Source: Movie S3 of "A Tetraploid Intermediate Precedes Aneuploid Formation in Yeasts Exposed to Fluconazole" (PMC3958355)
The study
The authors expose yeast-form Candida albicans, a normally diploid fungal pathogen, to the antifungal fluconazole, which inhibits ergosterol synthesis. They follow cell shape, DNA content and cell division by flow cytometry and live microscopy.

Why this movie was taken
It shows a cell during drug exposure, from the set filmed after about 4 h in fluconazole; a separate movie shows a no-drug control. Left panel: transmitted light, showing cell outline and bud. Right panel: the same field in fluorescence, with Tub1-GFP (green, microtubules, reporting the spindle) and Nop1-RFP (red, nucleolus, used to follow the nuclear cycle). Cells were held in a microfluidic chamber under flowing medium, with fluconazole at 10 µg/ml. The methods give a 100x objective, five z-planes 0.5 µm apart and one time point every 5 min; whether the movie keeps every time point is not stated. No clock or scale bar is visible in the frames supplied.

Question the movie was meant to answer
How do the spindle and nucleolus behave over time, and how does this relate to bud growth, in a cell exposed to fluconazole?

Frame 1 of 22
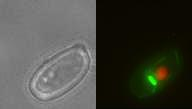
This yeast-form Candida albicans cell already carries a short, bipolar-looking spindle but has little or no bud. Tub1-GFP is concentrated in a compact bar beside a single, round Nop1-RFP nucleolus, so the nucleus appears undivided and not yet in anaphase. The bar lies roughly across the cell's long axis. Dimmer Tub1-GFP strands, probably cytoplasmic microtubules, run along the cell toward the end nearer the nucleolus, where the outline shows a small, dark-edged corner that could be a bud just emerging or an old division scar.

In budding yeasts, mitosis is closed: the spindle forms inside an intact nuclear envelope between duplicated spindle pole bodies. Cytoplasmic microtubules orient it toward the bud neck, and anaphase elongation then sends one chromosome set, with its share of nucleolus, into the bud. Bud growth and the nuclear cycle are normally coordinated, and a short spindle usually accompanies a clearly visible bud.

Fluconazole blocks Erg11, depleting ergosterol and allowing abnormal sterols to accumulate in membranes, which could slow bud growth. The experiment asks whether the nuclear cycle waits. A spindle with almost no bud hints that the two may already be out of step after about 4 h of drug, but one frame cannot establish this, and a bud hidden above or below the cell remains possible.

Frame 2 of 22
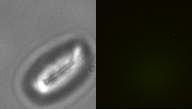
The cell's spindle and nucleolus cannot be followed across this interval, and nothing here shows that either has disassembled. The whole cell has gone out of focus: its wall has become a broad dark halo around a bright core just as Tub1-GFP fades to a faint haze over the cell body and Nop1-RFP drops out. Real spindle breakdown would release tubulin into the cytoplasm, leaving a diffusely labelled cell with a sharp outline, and would not be expected to remove Nop1 at the same moment.

The cell keeps its place and orientation, with no large bud projecting from its side. The end nearer the nucleolus still looks angular, so the corner seen earlier is probably a real feature, but the blur cannot separate a small bud from an old scar. Whether the spindle has run ahead of bud growth therefore remains open until focus returns.

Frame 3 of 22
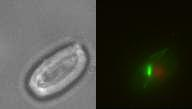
The cell still holds a short, preanaphase-like spindle beside one undivided nucleolus, so the loss of signal in the previous frame was defocus rather than spindle breakdown. Tub1-GFP again forms a compact bar, with the round Nop1-RFP mass next to it.

Thin microtubules now extend from near both ends of the bar. The longer one reaches toward the angular corner of the cell and the shorter one toward the opposite end, which fits cytoplasmic microtubules growing from two separated spindle pole bodies and supports a bipolar spindle. In budding yeasts, such microtubules explore the cortex and are captured at the bud site or neck, pulling the spindle into line. Here the bar remains oblique to the cell's long axis, so alignment is probably incomplete.

At that corner the dark wall outline is interrupted by a small bright bump. It could be an emerging bud, but no clear bud has formed, so the spindle still appears to be ahead of budding.

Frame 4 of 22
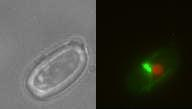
The spindle has swung within the cell rather than lengthened. The Tub1-GFP bar stays short but has turned to lie almost straight across the cell's long axis, one end now pointing at the nucleolus, so it is further from alignment with the angular end than before. Nop1-RFP remains one round mass, its sharper edge probably due to better focus, and anaphase has not begun.

Such swinging is expected when cytoplasmic microtubules push and pull on the spindle poles without a lasting capture at the cortex. The long strand toward the corner is now only a faint trace, which fits a lost or shortened contact, though it may simply lie outside the focal planes.

At the corner, dark marks now cross the outline beneath a faint, rounded rim, making a tiny bud more plausible, but the changed focus could also produce this at an old scar. Any bud is still very small beside an already assembled spindle.

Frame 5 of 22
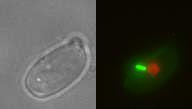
The spindle has swung partway back toward the cell's long axis but has not elongated, so the nucleus is still in a preanaphase state. The Tub1-GFP bar keeps about the same length, and one end still points at the single Nop1-RFP mass. Spindle and nucleolus have also shifted together, slightly away from the angular end, as expected if the whole nucleus is being moved and turned inside its intact envelope. A faint strand still runs along the cell's flank toward the corner, so some microtubule contact there may persist, but it is not drawing the nucleus toward the bud site.

At the corner, the outline now rises into a small rounded tip with dark marks at its base. This strengthens the case for an emerging bud, although focus has changed again. If it is a bud, it remains tiny beside a well-formed spindle. The bar's more solid, brighter look is probably better focus rather than added tubulin.

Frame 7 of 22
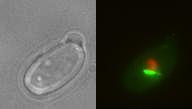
The corner of the cell is now clearly a bud, so the old-scar alternative raised earlier can be dropped. A small rounded dome sits beyond a dark boundary at the end of the mother. Its outer edge has advanced only slightly, so sharper focus reveals it more than rapid growth does. A bud this small beside a well-formed spindle supports delayed budding relative to the nuclear cycle.

The nucleus has probably rolled within the mother. The spindle first dropped out of focus while the nucleolus stayed sharp, as expected if it swung to another depth. The Tub1-GFP bar, which had pointed end-on at the nucleolus, now lies along the nucleolus's side facing away from the bud. It remains oblique to the cell axis and looks only slightly longer, which reduced tilt could explain. The single Nop1-RFP mass argues against nucleolar division.

During this roll a thin Tub1-GFP strand, probably a cytoplasmic microtubule, ran from beside the nucleolus to the base of the bud; only a faint trace remains there now. The bud site is therefore being reached, but the contact has not drawn the spindle toward the neck.

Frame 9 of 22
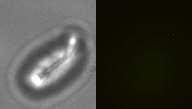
Before focus was lost again, a cytoplasmic microtubule had reached into the small bud. A thin Tub1-GFP strand ran from beside the nucleolus along the mother and ended within the bud outline, further than the strand seen earlier at the bud's base. The bud cortex is now within reach, though one brief sighting cannot show stable attachment.

The spindle also swung at the nucleolus's flank and appeared as a shorter bar, about two-thirds of its length just before and close to the short bars seen earlier. A tilt toward the viewing axis would foreshorten it this way and fits the earlier rolling, although true shortening cannot be excluded. Nop1-RFP remained one mass, so there was still no sign of anaphase, while the bud's dome stood only slightly further out.

By the current frame both markers have vanished while the cell shows the broad dark halo of defocus, so their loss is not evidence of spindle or nucleolar disassembly.

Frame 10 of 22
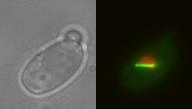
The spindle came through the defocused interval intact and has begun to lengthen. Tub1-GFP forms one thin, straight bar nearly a third of the mother's length, about one and a half to two times as long as at any earlier sharp view. Earlier bars stayed short at several different angles, so tilt alone is unlikely to explain the change. The nucleus may be entering anaphase, or the preanaphase spindle may simply have grown; Nop1-RFP is still a single, somewhat flattened mass on the bud-facing side of the bar, so the nucleolus has not been divided.

The bud is now a distinct, small round knob with a narrowed base, and it has grown since it first became unmistakable, although it is still less than half the mother's width. The whole spindle remains in the mother, oblique to the bud axis and well short of the neck. No distinct microtubule now reaches the bud, which suggests that the earlier contact was transient, although a thin strand could be too dim to see. A spindle lengthening beside such a small bud is consistent with bud growth lagging the nuclear cycle. These markers cannot show whether a checkpoint had been holding the spindle short.

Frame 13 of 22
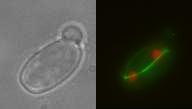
The nucleus has entered anaphase and is dividing entirely inside the mother. Its spindle first lengthened abruptly, to nearly twice its last length and about three times its early length, while the nucleolus stretched alongside it. The nucleolus then split into two Nop1-RFP masses, which moved toward opposite ends as elongation slowed, the spindle now spanning about three-quarters of the mother. This order suggests chromosome segregation within a closed nucleus, with the nucleolus resolving late, although chromosomes are not labelled.

The spindle now follows the mother's long axis. Its thin, bowed form with a brighter middle stretch fits overlapping midzone microtubules pushing the poles apart against resistance. The bud-side pole lies near the neck but has not crossed it, and both nucleoli remain in the mother. The bud has enlarged modestly, to about half the mother's width, but still lags behind nuclear division, so the mother may become binucleate unless one nucleus moves into the bud.

In the study's no-drug control cell, by contrast, the bud was nearly as large as the mother at anaphase and the nucleolus stretched through the neck as it divided. Division inside the mother is not abnormal in itself: it is the rule in C. albicans hyphae (PMC4767323).

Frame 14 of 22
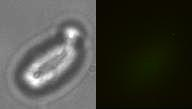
The cell's anaphase cannot be followed across this interval, and nothing here shows that the spindle has broken down or that either nucleolus has moved. Tub1-GFP falls to a faint central haze and Nop1-RFP disappears just as the mother and bud take on the broad dark halo of defocus, the same combination from which an intact spindle re-emerged earlier.

The bud remains a single small knob attached to the mother, with no clear growth, though blur hides its true edge and the neck.

The loss of view comes at an informative stage. With both nucleoli last seen in the mother, the bud-side pole could still pass through the neck, or the cell could leave mitosis with two nuclei in the mother. In budding yeast, a position checkpoint tends to keep the long spindle intact until a pole enters the bud; whether this cell waits remains unknown until focus returns.

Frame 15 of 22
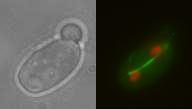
The cell has held its late-anaphase spindle through the defocused interval, so the spindle did not break down, and both daughter nuclei apparently remain in the mother. Tub1-GFP again traces a thin, bowed spindle, brightest in the middle, as expected where antiparallel microtubules overlap. Two compact, well-separated Nop1-RFP masses lie toward opposite ends of the mother, so nucleolar division has not reversed.

A small Tub1-GFP patch lies beyond the bud-side nucleolus, just inside the mother near the neck. It could be the spindle pole or cytoplasmic microtubules reaching from that pole, but neither nucleolus nor a clear spindle segment has entered the bud.

The bud is now sharply rounded and about half the mother's width. It has room to grow further, and nuclear division is clearly ahead of it. The persistent spindle fits a delay in mitotic exit until a pole enters the bud, though slow late anaphase would look similar.

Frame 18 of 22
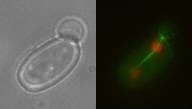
The cell is now bringing its late-anaphase spindle to the bud neck, so one daughter nucleus may still be delivered into the bud. The patch seen earlier beside the bud-side nucleolus proves to be at the spindle's end, most likely marking its pole: the Tub1-GFP line first ran unbroken into it, with no clear elongation beyond its earlier late-anaphase length. A faint microtubule then reached from this pole into the base of the bud, and the pole moved from just inside the mother to the neck.

This order fits a cytoplasmic microtubule drawing the pole budward, probably through cortical dynein, as in other budding yeasts, although spindle elongation hidden by tilt could also push it.

The bud-side Nop1-RFP mass has shifted slightly toward the neck, but both nucleoli remain in the mother. The bud has continued to enlarge slowly over the same interval. Segregation therefore still precedes nuclear entry. The spindle's far end has faded along with its neighbouring nucleolus, which suggests tilt or defocus more than disassembly, so mitotic exit is not yet evident.

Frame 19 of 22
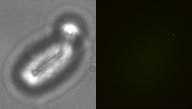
The cell's late mitosis is hidden over this interval, so neither spindle breakdown nor entry of a nucleus into the bud can be inferred. Tub1-GFP drops to a barely detectable haze and both Nop1-RFP masses disappear as mother and bud take on the broad dark halo of defocus. The spindle came back intact after earlier lapses like this, although this late in anaphase true disassembly during the gap is also possible.

The bud stays attached and no other bud is visible. Its blurred outline is broader than in the previous, equally defocused view, so it has grown while the nuclei waited in the mother, but blur hides whether a septum has formed at the neck.

The bud-side pole was last seen at the neck with its nucleolus still in the mother. When focus returns, a nucleolus inside the bud would show late delivery of one nucleus, whereas two in the mother with no spindle would suggest mitotic exit as a binucleate cell.

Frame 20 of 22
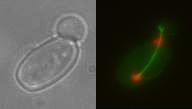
The bud-side spindle pole has now apparently passed through the neck, so the cell is belatedly delivering one daughter nucleus toward the bud. With focus restored, Tub1-GFP forms one thin, continuous bowed line from the far nucleolus, past the bud-side nucleolus, to a small forked tip inside the bud. The fork is probably the pole with short cytoplasmic microtubules, as expected if cortical dynein is drawing it in, although the segment beyond the nucleolus could itself be cytoplasmic microtubules with the pole still at the neck.

The bud-side Nop1-RFP mass lies at the mother side of the neck and has not clearly entered, while its sister remains deep in the mother. The two are about a quarter further apart than through the preceding late-anaphase frames, so some renewed spindle elongation, or lost tilt, accompanied this step. The far end's return confirms that it had not disassembled. The intact spindle argues against completed mitotic exit, making a binucleate mother less likely but still possible.

The bud is round and measurably larger than before the focus gap, so it is still growing; nuclear division clearly preceded delivery to it.

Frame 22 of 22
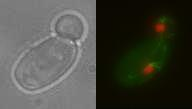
The cell has delivered one daughter nucleus into the bud and then dismantled its spindle, so it seems to be leaving mitosis with one nucleus on each side of the neck, and the binucleate mother considered earlier did not form. The bud-side nucleolus first lay elongated along the neck as it passed, with the spindle bent behind it and its pole deeper in the bud, then rounded up inside the bud.

The mother's nucleolus moved budward too and the spindle did not lengthen. In this last step, that favours pulling of the whole spindle from the bud, probably by cortical dynein, over pushing by elongation.

The continuous Tub1-GFP line then vanished while both Nop1-RFP masses stayed compact and bright, so this is true disassembly rather than defocus. Short microtubules remain beside each nucleolus, probably cytoplasmic arrays at the poles; a faint thread from the neck into the mother could be a spindle remnant or a cytoplasmic microtubule.

Spindle breakdown only after delivery fits a position checkpoint delaying exit, though slow late anaphase would look the same. The bud, now about two-thirds to three-quarters of the mother's width, received its nucleus well after the nucleus had divided in the mother. Cytokinesis is not shown.

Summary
In budding yeasts, the spindle elongates inside an intact nucleus while cytoplasmic microtubules steer one pole into the bud. This fluconazole-exposed mother already has a short spindle and one Nop1-RFP nucleolus in frame 1, when budding is only suspected. The bud is unmistakable by frame 7. The spindle swings repeatedly through frames 3–8; microtubules touch the bud's base or interior (frames 6 and 8) without drawing it in. By frame 10 it is one and a half to two times longer, with the nucleolus undivided. It then elongates along the mother and the nucleolus splits by frame 12, leaving both masses in the mother. The bud grows throughout, from under half the mother's width at frame 10 to about two-thirds to three-quarters by frame 22. The bud-side pole reaches the neck by frame 18 and apparently passes it by frame 20. By frame 22, one nucleolus is in the bud, the other in the mother, and the spindle has disassembled. If every 5-min time point was kept, frames 1, 7, 10–12, 18, 20 and 22 fall at about 0, 30, 45–55, 85, 95 and 105 min, but no clock confirms this. Cytokinesis is not shown.

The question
This movie answers the first half fairly clearly: a short spindle persists, nucleolar division occurs within the mother (by frame 12), and one nucleolus enters the bud only by frames 21–22, followed by spindle breakdown. It answers the link to bud growth partly. In the no-drug control cell, Tub1-GFP stays compact while the bud grows nearly as large as the mother; only then does the spindle elongate, and the nucleolus divides through the neck. Here the nucleolus divides when the bud is about half the mother's width, and delivery lags by about nine frames. This supports anaphase running ahead of bud growth, which is slow or late rather than stopped. Fluconazole similarly inhibits budding and brings premature mitosis in Cryptococcus (PMC5471349). One cell per condition, with gaps in focus, cannot show that the drug caused this. Division within the mother alone is not abnormal, since C. albicans hyphae do it (PMC4767323). Failed segregation is not seen.

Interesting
First, the spindle stays short through frames 1–8. A spindle-assembly checkpoint delay is possible, but the control's Tub1-GFP signal stays compact for over twenty frames, so nothing here shows an unusual delay (low confidence). Timing many Mad2-deleted and normal cells, drugged and undrugged, with labelled kinetochores, would test it.

Second, the long spindle disappears only after a nucleolus enters the bud. A position checkpoint, known to delay mitotic exit in S. cerevisiae (PMC4450052), may be acting (moderate confidence); slow late anaphase is the alternative. Deleting BUB2 or BFA1 in drug should cause earlier spindle breakdown and more binucleate mothers if the checkpoint acts.

Third, delivery seems to have two steps. As the pole enters the bud (frames 18–20) the nucleoli move about a quarter further apart, so elongation may help; then, in frames 20–22, both nucleoli move budward while the spindle does not lengthen, which suggests pulling from the bud (moderate confidence; low for dynein). Dynein deletion, or laser cutting of the bud-directed microtubules, should stop or reverse the second step. Faster three-dimensional imaging would exclude tilt.

